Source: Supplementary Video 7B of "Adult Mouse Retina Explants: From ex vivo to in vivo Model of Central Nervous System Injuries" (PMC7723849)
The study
The authors culture pieces of adult mouse retina for about two weeks, so that retinal ganglion cells grow axons onto a poly-L-lysine and laminin-coated surface. They cut single axons with a laser and use the cultures to study axon growth, injury and transport. For organelle tracking, PTEN was deleted beforehand by injecting AAV2-Cre into the eyes of PTEN-floxed mice, which activates the mTOR growth pathway.

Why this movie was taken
It is the after-cut recording of a single axon; a separate movie shows an intact axon. LysoTracker Red (red) labels acidic organelles and is used to track lysosomes. The arrow marked "soma" points towards the cell body, so the proximal part is on the left and the distal part on the right. The asterisk presumably marks the laser cut, and the yellow line appears to outline the axon; neither is explained in the caption. Spinning disk confocal, one image per second; clock 00:00 to 05:00 (min:s). Scale bar 10 µm.

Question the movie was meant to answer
How do LysoTracker-labelled organelles behave, and where are they, in an adult axon during the minutes after a laser cut?

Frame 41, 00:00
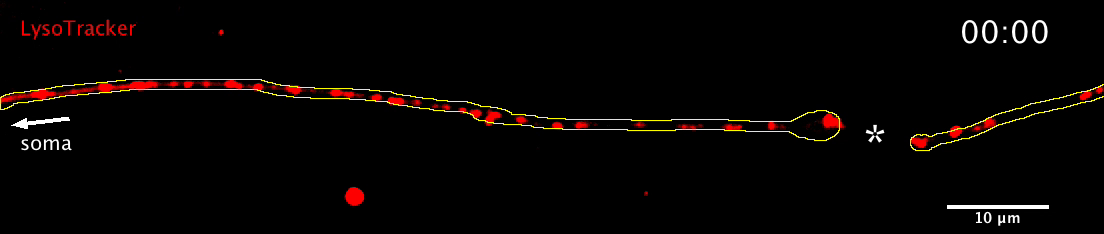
The axon of an adult retinal ganglion cell has been severed and now exists as two pieces: a proximal stump still joined to its soma and a distal segment cut off from it, about 7 µm apart across the presumed laser site. LysoTracker is trapped where the V-ATPase has acidified a compartment, so it reports late endosomes, lysosomes and maturing autophagic organelles rather than lysosomes alone. In other neurons, kinesins carry these organelles outward along microtubules, and dynein brings them back; in the rat optic nerve, most moving autophagic vesicles travel toward the soma, where degradation is completed (PMC11134632). The movie asks what happens to that traffic when the track suddenly ends; PTEN loss should favour growth, but this recording alone cannot test its effect.

A large acidic cluster sits at the extreme tip of the stump. The drawn outline widens there from roughly 1 µm to a 3 µm bulb, but the label does not fill it, so neither swelling nor resealing of the stump is shown yet. Organelles line the shaft more densely toward the soma than near the cut, and the distal segment also holds some, including at its cut end. Label retention means both pieces still contain acidic compartments. Whether the tip cluster was delivered, stranded or damaged by the laser cannot be told from one frame.

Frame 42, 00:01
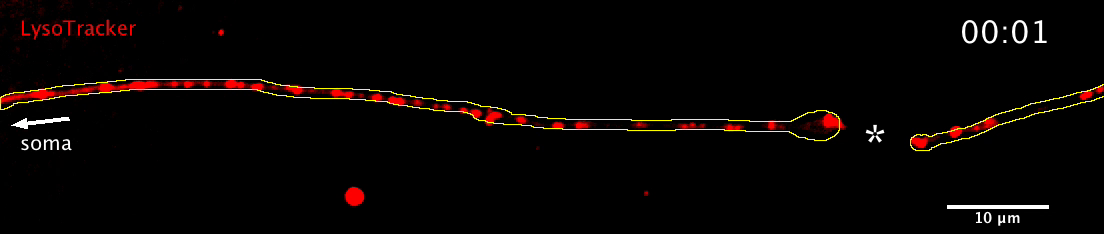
In this first second, most acidic organelles stay where they were in both pieces of the axon. Fast axonal transport in other neurons often runs near 1 µm/s, which would carry an organelle clearly along the shaft between these frames. The bright organelles near the cut end of the distal segment keep their spacing, and the tip cluster remains at the end of the proximal bulb. They may be docked, pausing between runs or held where the track is damaged, and one second cannot separate these. Small shifts among the dim shaft organelles are too slight to call transport.

The faint LysoTracker haze now visible in the bulb and between organelles is not good evidence for new acidic vesicles or leakage, because the background outside the axon brightens too.

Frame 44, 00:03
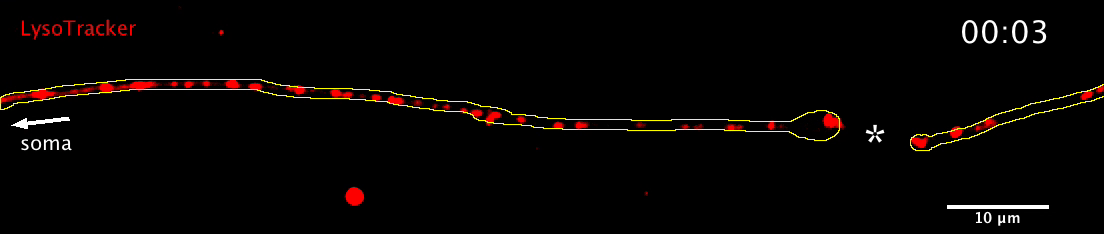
Acidic organelles are still largely parked on both sides of the cut. Over these two seconds, an organelle running at 1 µm/s would cover about 2 µm, yet the distinct ones shift by no more than a few tenths of a micrometre. The organelle just behind the bulb stays roughly 6 µm from the tip cluster and nothing bright crosses between them, so the stump neither delivers cargo to the cluster nor visibly clears it. Small jiggles along the shaft fit tethered organelles better than sustained motor-driven runs, although in the crowded stretch toward the soma one organelle could replace another unnoticed.

The dim haze in the bulb fades together with the background outside the axon, which supports reading it as an imaging change rather than leaking or newly acidified vesicles. The bright organelles keep their label, so there is no sign of sudden, widespread loss of acidity. The study's separate intact recording shows the same debris around the axon, so it is very probably this axon before the cut. There, organelles repeatedly run toward the soma at about 1–2 µm/s, so the stillness here probably follows the cut.

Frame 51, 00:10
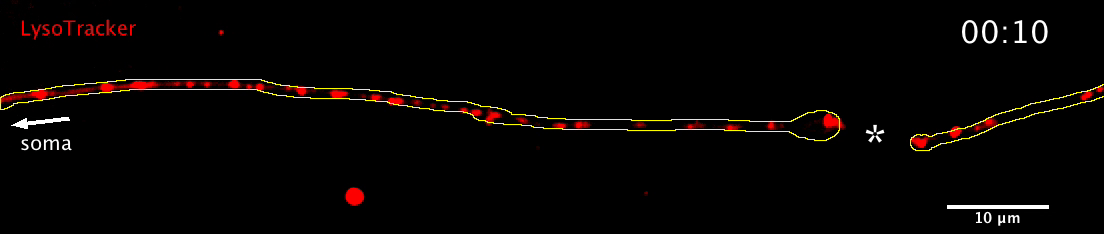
The severed axon still holds most of its acidic organelles in place, and the pause now looks longer than a brief gap between runs. In seven seconds, cargo moving steadily at 1 µm/s could have covered the roughly 6 µm from the organelle just behind the bulb to the tip cluster, yet both stay put. The organelles near the cut end of the distal segment also keep their spacing, so neither cut end visibly gains or exports cargo.

The proximal shaft is not entirely frozen. About 15 µm behind the tip, two dim organelles roughly 1 µm apart give way to one brighter spot with a fainter neighbour. About 50 µm behind the tip, one organelle draws about half a micrometre toward the soma until it touches the next, while at a bend some 58 µm behind the tip an elongated organelle resolves into two about 1 µm apart. Short motor-driven steps or loosely tethered drift could explain this. The apparent joining and parting may be fusion and fission, clustering or simply overlap below the resolution limit. No sustained run in either direction is evident.

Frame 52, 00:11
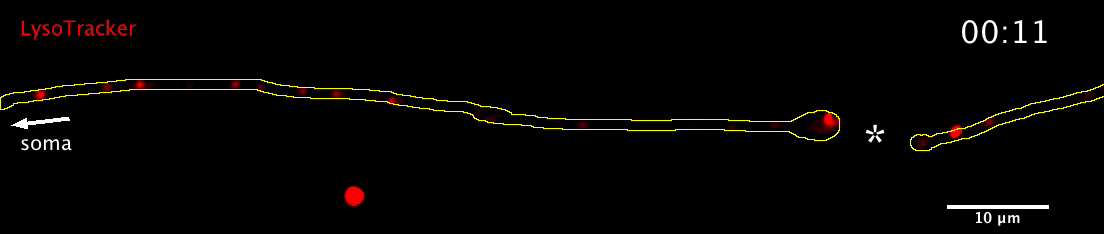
The acidic organelles probably have not emptied in this second, even though LysoTracker signal drops sharply along both pieces of the axon. A pH collapse or membrane permeabilisation would have to strike two disconnected segments at once, and it would not explain why small specks outside the axon fade too. A focus shift or exposure change fits better, and focus would explain the uneven loss: the organelle at the distal cut end nearly vanishes while its neighbour stays bright. The spots still detectable, including the tip cluster, keep their positions, so the organelles remain parked with no sign of a run in either direction.

The bulb is the exception, since a faint haze beside the tip cluster becomes clearer while its surroundings darken. Background brightening cannot explain this, unlike the earlier haze. The optical section may now cut a different depth of the thick bulb, where small acidic vesicles or leaked dye could lie; newly arrived cargo is possible but not seen.

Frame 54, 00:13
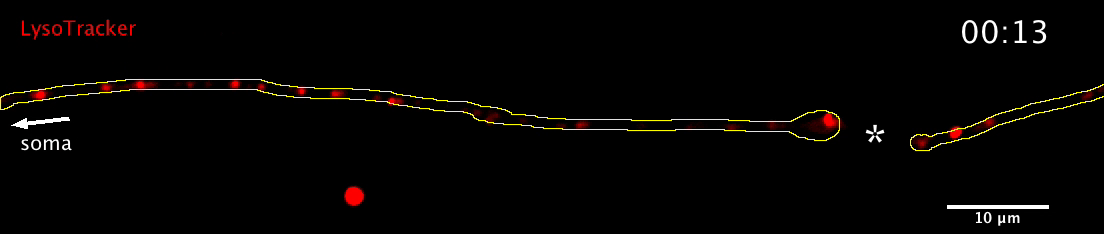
The acidic organelles never emptied: LysoTracker signal stays low at 00:12, then begins to return by 00:13 in both pieces of the severed axon, at almost the same positions. Recovery is only partial, to a little under half the pre-drop level in the proximal shaft and a little over half in the distal segment. Two disconnected segments are unlikely to re-acidify and reload dye together within a second, so this strengthens the reading of a brief focus change. The organelle at the distal cut end brightens in place, and those along the proximal shaft reappear within a few tenths of a micrometre of where they were, too little to show transport.

The bulb's haze brightens along with the shaft organelles and is already stronger than before the drop. A shifted optical section could now pass through dim material there, such as small acidic vesicles or free dye; newly delivered cargo is not seen. The tip cluster remains in place, and no organelle visibly runs toward either cut end or the soma.

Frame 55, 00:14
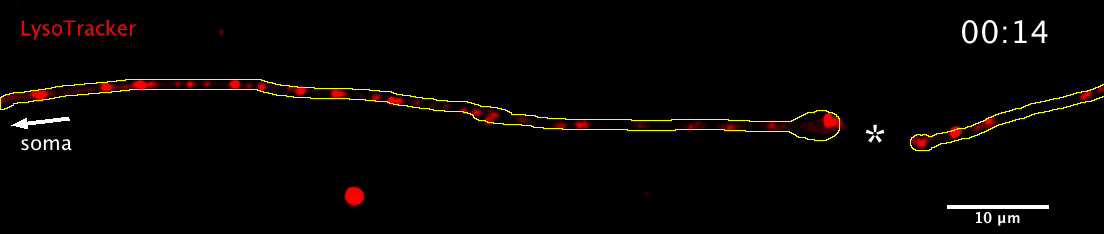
The severed axon keeps its acidic organelles parked as most of the LysoTracker signal recovers in both pieces. The organelle at the distal cut end again rivals its neighbour, and proximal organelles brighten without visibly changing their spacing. Specks outside the axon return too, so this is recovering focus or exposure rather than renewed proton pumping or delivery of new cargo. The larger look of the brightest organelles, including the tip cluster, fits that recovery and is not evidence of fusion or swelling.

With the signal back, several small, dim organelles show in the last 15–20 µm of proximal shaft before the bulb. This stretch is therefore sparsely stocked rather than empty; they may be smaller or less acidic compartments, or lie slightly out of focus. None visibly runs toward the tip or soma in this second.

Recovery is not a simple return. The dimmer shaft organelles and the outside specks stay fainter than at 00:10, while the bulb's haze is several times brighter. The focal plane has therefore probably settled at a slightly different depth, where dim material in the stump shows better. Near the neck this haze forms a band no wider than the shaft, as faintly labelled axoplasm running on to the tip cluster would.

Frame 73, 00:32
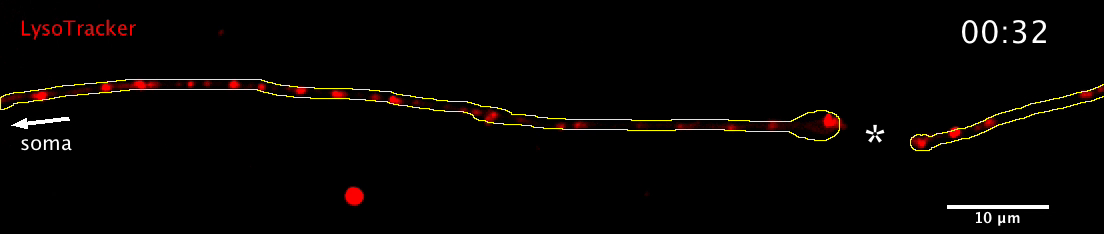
The severed axon keeps its larger acidic organelles in place for another 18 seconds, long enough for steady transport at 1 µm/s to cover about 18 µm. The tip cluster and the organelles near the distal cut end hold their positions, so neither end visibly accumulates or exports cargo. The distal organelle farthest from the cut only wavers by a fraction of a micrometre and returns, as a tethered organelle or a motor reversing would.

The proximal shaft is more active. About 15 µm behind the tip, one dim organelle creeps roughly 1 µm toward the soma between about 00:24 and 00:32, leaving a fainter neighbour behind. At little more than 0.1 µm/s this is some ten times slower than typical fast transport, so a hindered motor or elastic recoil would explain it better than a free run. About 34 µm behind the tip, two neighbouring organelles give way by about 00:26 to one prominent spot with a dimmer one toward the soma; clustering or overlap could explain that, and fusion is not demonstrated. Motion therefore seems local and slow rather than absent, with no sustained run toward the soma or tip. The bulb's faint haze persists without visibly building into new organelles.

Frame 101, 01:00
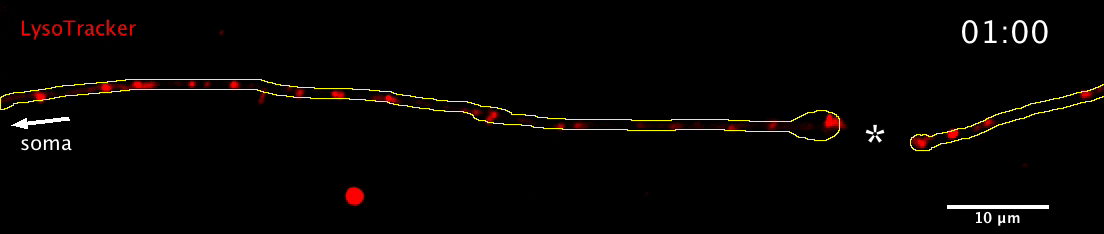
The severed axon still shows no fast run along its shaft, but one acidic organelle in the proximal piece now moves sideways. About 57 µm behind the tip, at a bend, LysoTracker signal that sat inside the outline at 00:32 lies about 0.9 µm to one side by 00:46, stretches further out around 00:51–00:55, and has drawn partly back to about 0.6 µm by 01:00. The organelle may have entered a short side process, or the axon may bulge beyond a drawn outline that does not follow it; a nearby process cannot be excluded. Its neighbours hold their places, so this looks local rather than a drift of the whole axon.

Nearer the cut, the slow organelle about 15 µm behind the tip creeps another 0.7 µm toward the soma. About 44 µm behind the tip, a dimmer and a brighter organelle resolve into one spot, by short movement, clustering or overlap.

The tip cluster changes from rounded to more angular and lobed without leaving the bulb end; several compartments may have rearranged, though its dimming also makes separate lobes easier to see. The bulb's haze is fainter, and organelles near the distal cut end merely waver.

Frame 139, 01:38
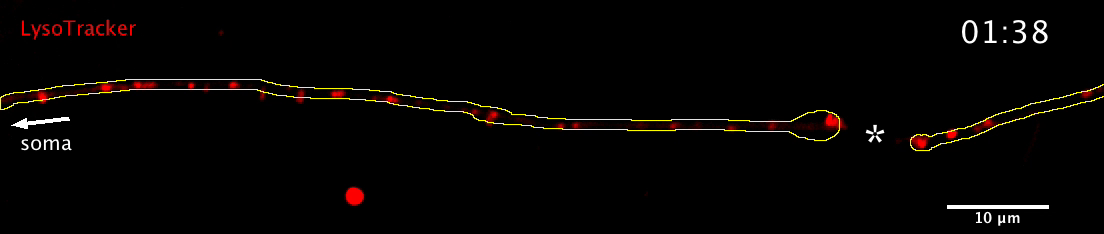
The severed axon enters its second minute with its acidic organelles still confined to short local movements, while thin, faintly labelled processes appear beside the distal piece. Over 38 seconds, steady transport at 1 µm/s would cover about 38 µm, yet the distinct organelles keep their order in both pieces, and none runs toward the soma or either cut end.

The sideways mover at the bend shuttles by a few tenths of a micrometre without returning to the shaft's midline. About 53 µm behind the tip, a second organelle stretches across the shaft from about 01:08 and is still elongated at 01:38. Both may be caught at the base of short side processes or pulled toward the axon's edge; the drawn outline cannot settle this. The tip cluster becomes more compact without leaving.

Between 01:05 and 01:11, the distal cut end gains a faint spur ending in a bead about 1.5 µm into the gap. Farther along the distal segment, a faint filament some 5 µm long shows from about 01:20. It runs from the axon's edge toward a place where a dim speck sat until then. The rest of the segment holds steady, so these are probably thin filopodium-like processes or retraction fibres extending or swinging into focus, though the filament could still be attached debris.

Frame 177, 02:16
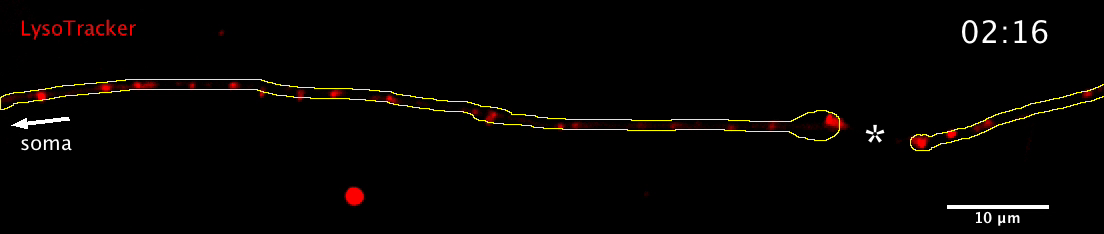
The severed axon remains in the same confined state past two minutes. No acidic organelle runs toward the soma or either cut end in another 38 seconds, and the spacing of the bright ones in both pieces is nearly unchanged. Such persistence makes tethering or lost motor engagement more likely than ordinary pauses between runs. LysoTracker shows neither microtubules nor motors, so it cannot say which has failed.

What motion there is stays local. About 49 µm behind the tip, an elongated organelle or pair becomes more compact. The tip cluster spreads again into a broader, lobed shape toward the cut side of the bulb, without any visible arrival, which supports reversible rearrangement of several compartments within the stump. From about 02:00 a very faint thread also leaves the tip and reaches 1–2 µm into the gap, facing the beaded spur that persists on the distal cut end.

The faint filament beside the distal segment sways and weakens while its upper end stays at the axon's edge. No labelled organelle passes along it. A thin side process is therefore likely, although a clinging fibre cannot be excluded.

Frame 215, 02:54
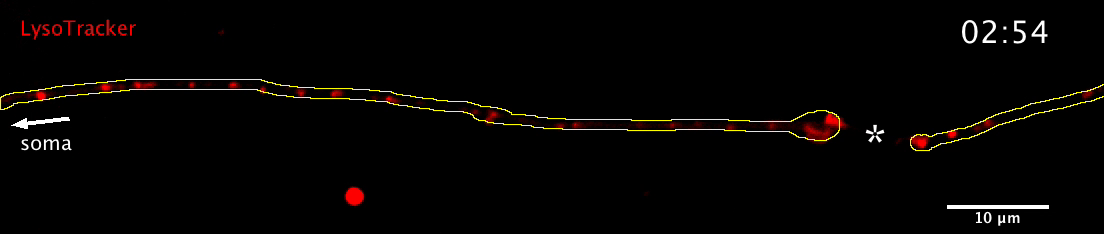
The cut end of the proximal stump now reorganises quickly, while the rest of the axon stays quiet. Until about 02:41 the bulb holds only its tip cluster and a faint band continuous with the shaft. The band brightens briefly near 02:43. From 02:46 dim LysoTracker-positive material flares along one flank, forming a loop by 02:48 and lying mostly beyond the drawn outline at 02:50. It then draws back inside within two seconds, and by 02:54 it is a brighter crescent roughly 2–3 µm long, curving around a darker centre.

No labelled organelle travels up the shaft to supply it, and the tip cluster remains. Shifting in and out of the flank within seconds suggests a bulging or ruffling part of the stump itself, as a bleb or a new growth-cone-like veil might do, carrying small acidic vesicles or weakly labelled membrane. Acidic material gathering around an unlabelled vacuole would also fit. Local movement into focus is possible, but the steady shaft and distal organelles argue against a general focus change. LysoTracker cannot tell whether this is repair or degeneration.

Along the shaft, about 27 µm behind the tip, one of two dim spots fades without a visible run.

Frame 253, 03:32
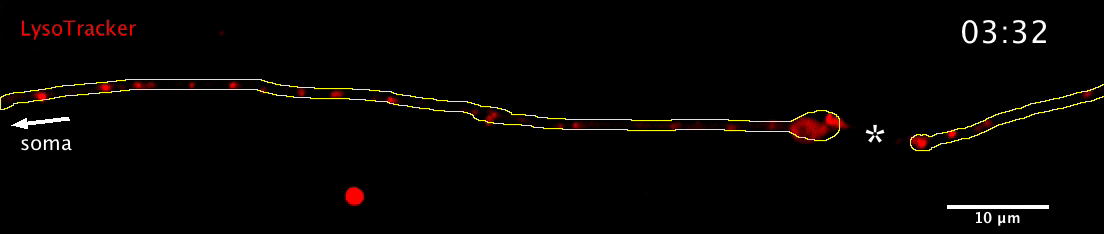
The proximal stump keeps reorganising within its cut end, and its dim LysoTracker-positive material becomes a large mass that shifts toward the soma. The crescent closes up by 03:07, becomes a diffuse patch in the bulb by 03:13, then spreads toward the neck. Most of the change comes after 03:26: the soma-side edge advances about 1.3 µm and the total signal nearly doubles within about six seconds. This leaves a mottled mass roughly 3.5 by 2.5 µm that stops where the bulb narrows into the shaft.

No organelle arrives along the shaft and the tip cluster stays put, so the material again seems local. So fast a rise suggests that existing material swings or swells into the optical section, rather than compartments acidifying one by one. Small acidic vesicles could be pooling there, or a weakly acidic, swollen compartment could be expanding; dye bound to disordered membrane is also possible. The mass spills past the fixed outline, so the bulb itself may be changing shape.

The lost dark centre weakens my suggestion of vesicles around a stable vacuole. Elsewhere, organelles in both pieces remain parked, so this is not yet retrograde transport.

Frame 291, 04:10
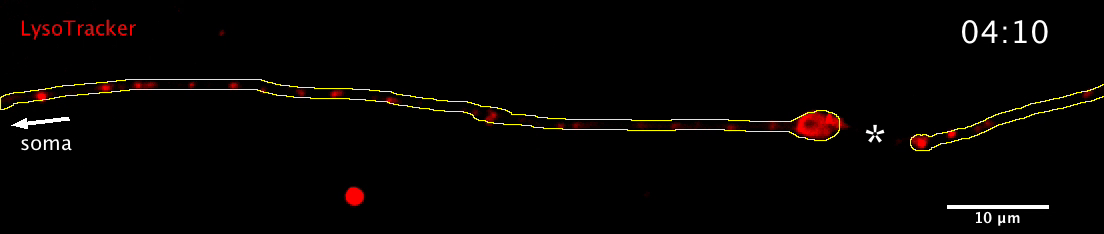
The proximal stump reverses the shift seen earlier: its LysoTracker-positive material turns into a bright ring that moves back toward the cut. The mass stays at the neck until about 03:51 while a darker centre opens. Its soma-side edge then retreats roughly 1 µm by 04:04, and by 04:10 a thick rim about 3 µm across nearly fills the bulb.

The returning dark centre revives the vacuole idea that I weakened at 03:32. An acidic vacuole should fill with dye, so acidic vesicles or tubules probably surround something non-acidic, such as an unlabelled vacuole or excluded cytoplasm. The rim brightens while most shaft and distal organelles do not, which argues against a general focus change. Further acidification, crowding or a local change in depth could explain it.

The ring now abuts the tip cluster, which looks less distinct, but overlap is as likely as fusion. No organelle runs along either piece, so the remodelling stays confined to the bulb.

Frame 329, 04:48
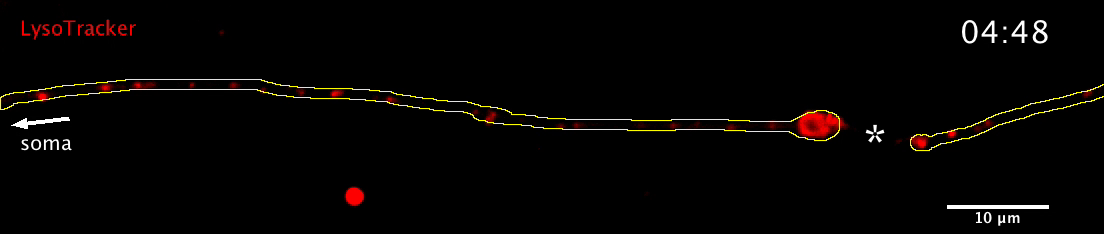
The bulb's LysoTracker-positive ring keeps shifting and reshaping, without sending material up the shaft. Its soma-side edge draws about 0.6 µm further toward the cut by 04:29 while the dark centre largely fills in and the mass bulges slightly past the outline. By 04:48 it has relaxed part of the way back as a rounder ring with its centre reopened. Back-and-forth movement like this makes the shift toward the soma at 03:32 look like local stirring rather than the start of retrograde transport.

A large, stable vacuole would be expected to keep its dark centre. Small acidic vesicles or tubules moving around and over a non-labelled core, or a ring tilting through the optical section, would explain the cycle better. Cytoskeletal pulling or pressure changes in the swelling could drive it, but neither is visible.

The tip cluster remains a separate lobe, so contact with the ring has not visibly ended in fusion. Shaft and distal organelles stay parked, apart from small brightness flicker.

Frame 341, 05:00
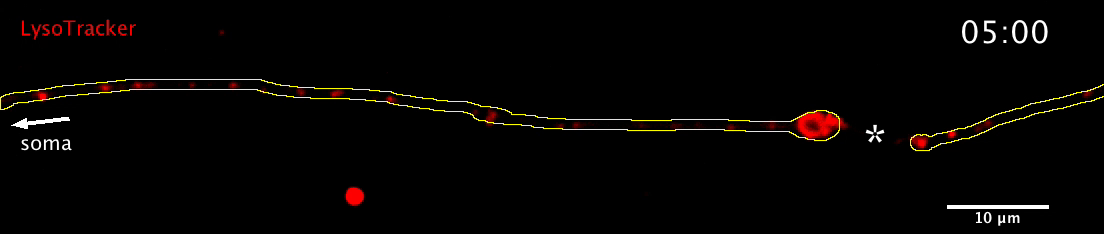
The severed axon ends the recording with most of its acidic organelles still parked and its main remodelling confined to the proximal bulb. Over these 12 seconds the LysoTracker-positive ring stays in place, and its darker centre becomes somewhat clearer by 05:00. The tip cluster remains a distinguishable lobe, so fusion is still not shown. This fits acidic vesicles or tubules shifting around a non-labelled core, though a ring tilting in depth could look the same. The shaft and distal organelles keep their spacing.

Across five minutes, acidic signal built up in the stump without any visible delivery along the shaft, pointing to local membrane reorganisation or acidification. No organelle in either piece made a fast run. The study's intact recording, very probably of the same axon, shows frequent runs at about 1–2 µm/s, mostly toward the soma, so transport of these organelles appears to have stopped around the time of the cut. Crush of the rat optic nerve likewise halves the motile autophagic vesicles at once, mainly through loss of retrograde runs (PMC11134632). This is one axon without a sham-lasered control, and repair cannot be told from degeneration here.

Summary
A retinal ganglion cell axon normally shares acidic organelles with its soma: in other neurons, kinesins carry them outward and dynein returns them for degradation. LysoTracker, trapped in compartments acidified by the V-ATPase, marks late endosomes, lysosomes and maturing autophagic organelles. Here the severed axon keeps such organelles in both pieces, and most stay parked within about 1 µm from 00:00 to 05:00. The signal drop at 00:11–00:12 reverses in place over 00:13–00:14, leaving dim organelles fainter and the bulb's haze brighter, so the focus probably shifted; pH collapse is unlikely. Shaft organelles jiggle or overlap, shift sideways near a bend (00:46 onward), or, in one case about 15 µm behind the tip, creep nearly 2 µm toward the soma over half a minute (00:24 to about 01:00).

The cut ends behave differently. Faint thin processes appear at the distal cut end (from 01:06), beside the distal segment (from about 01:20) and at the proximal tip (from about 02:00). The proximal bulb holds a tip cluster and faint haze until about 02:41. Material then flares along its flank and becomes an acidic crescent by 02:54. This spreads toward the neck by 03:32, its signal nearly doubling within six seconds. It forms a ring that moves back toward the cut by 04:10 and persists around a darker core at 05:00. No visible delivery precedes it, so local membrane rearrangement, acidification or movement into the optical section is likely.

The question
The movie answers this largely. It shows where the labelled organelles are: along the proximal shaft, at the tip of the bulb, and in the distal segment including its cut end (00:00). The distinct ones make no fast run in either direction (compare 00:00, 01:00, 02:54 and 05:00), while acidic signal builds up in the proximal bulb (02:54 to 05:00). The companion intact recording shows the same debris at the same spacing, so it is very probably the same axon. There, organelles run past one another at a median of about 1.4 µm/s, roughly five times more often toward the soma than away, and some cross more than 100 µm in about a minute. Fast transport of these organelles therefore appears to have stopped with the cut. In the rat optic nerve, crush also cuts the number of motile autophagic vesicles at once, but mainly the retrograde ones (PMC11134632). Dim organelles, or exchanges in the crowded stretch nearer the soma, could have been missed. The movie cannot separate the cut from laser or imaging damage without a sham control, nor show whether PTEN loss matters. The time since the cut is not given.

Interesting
First, transport appears to stop in both pieces, even about 80 µm from the cut, and not just at the broken end. A spreading calcium rise, loss of ATP or microtubule damage could each do this. I am confident that the runs are absent, less of the cause. Imaging calcium, ATP and EB3 through the cut, with calcium-free medium and a sham laser pulse, would separate them.

Second, the bulb's acidic ring appears late, without visible supply, while most shaft organelles dim, probably from bleaching. Acidic vesicles may gather around a non-acidic vacuole, internalised membrane may acidify, or the stump may bulge into focus. In the study's DIC movie of a standard cut, a small bulb forms on the proximal axon within about two minutes, so new swelling is plausible. I am confident of the build-up, less of its origin. Z-stacks with LAMP1 and a membrane dye, with or without bafilomycin, would test this.

Third, only the proximal cut end forms a ring; the distal end keeps compact organelles and grows only a faint beaded spur. Connection to the soma, microtubule polarity or chance could explain the asymmetry in this one axon. The ring material also moves toward the soma at 03:32 and back by 04:10 without leaving the bulb, which actomyosin pulling, motors on disordered microtubules or rotation in depth could produce. Repeated cuts with fast volumetric imaging of actin and EB3, plus blebbistatin or a dynein inhibitor, could test both.

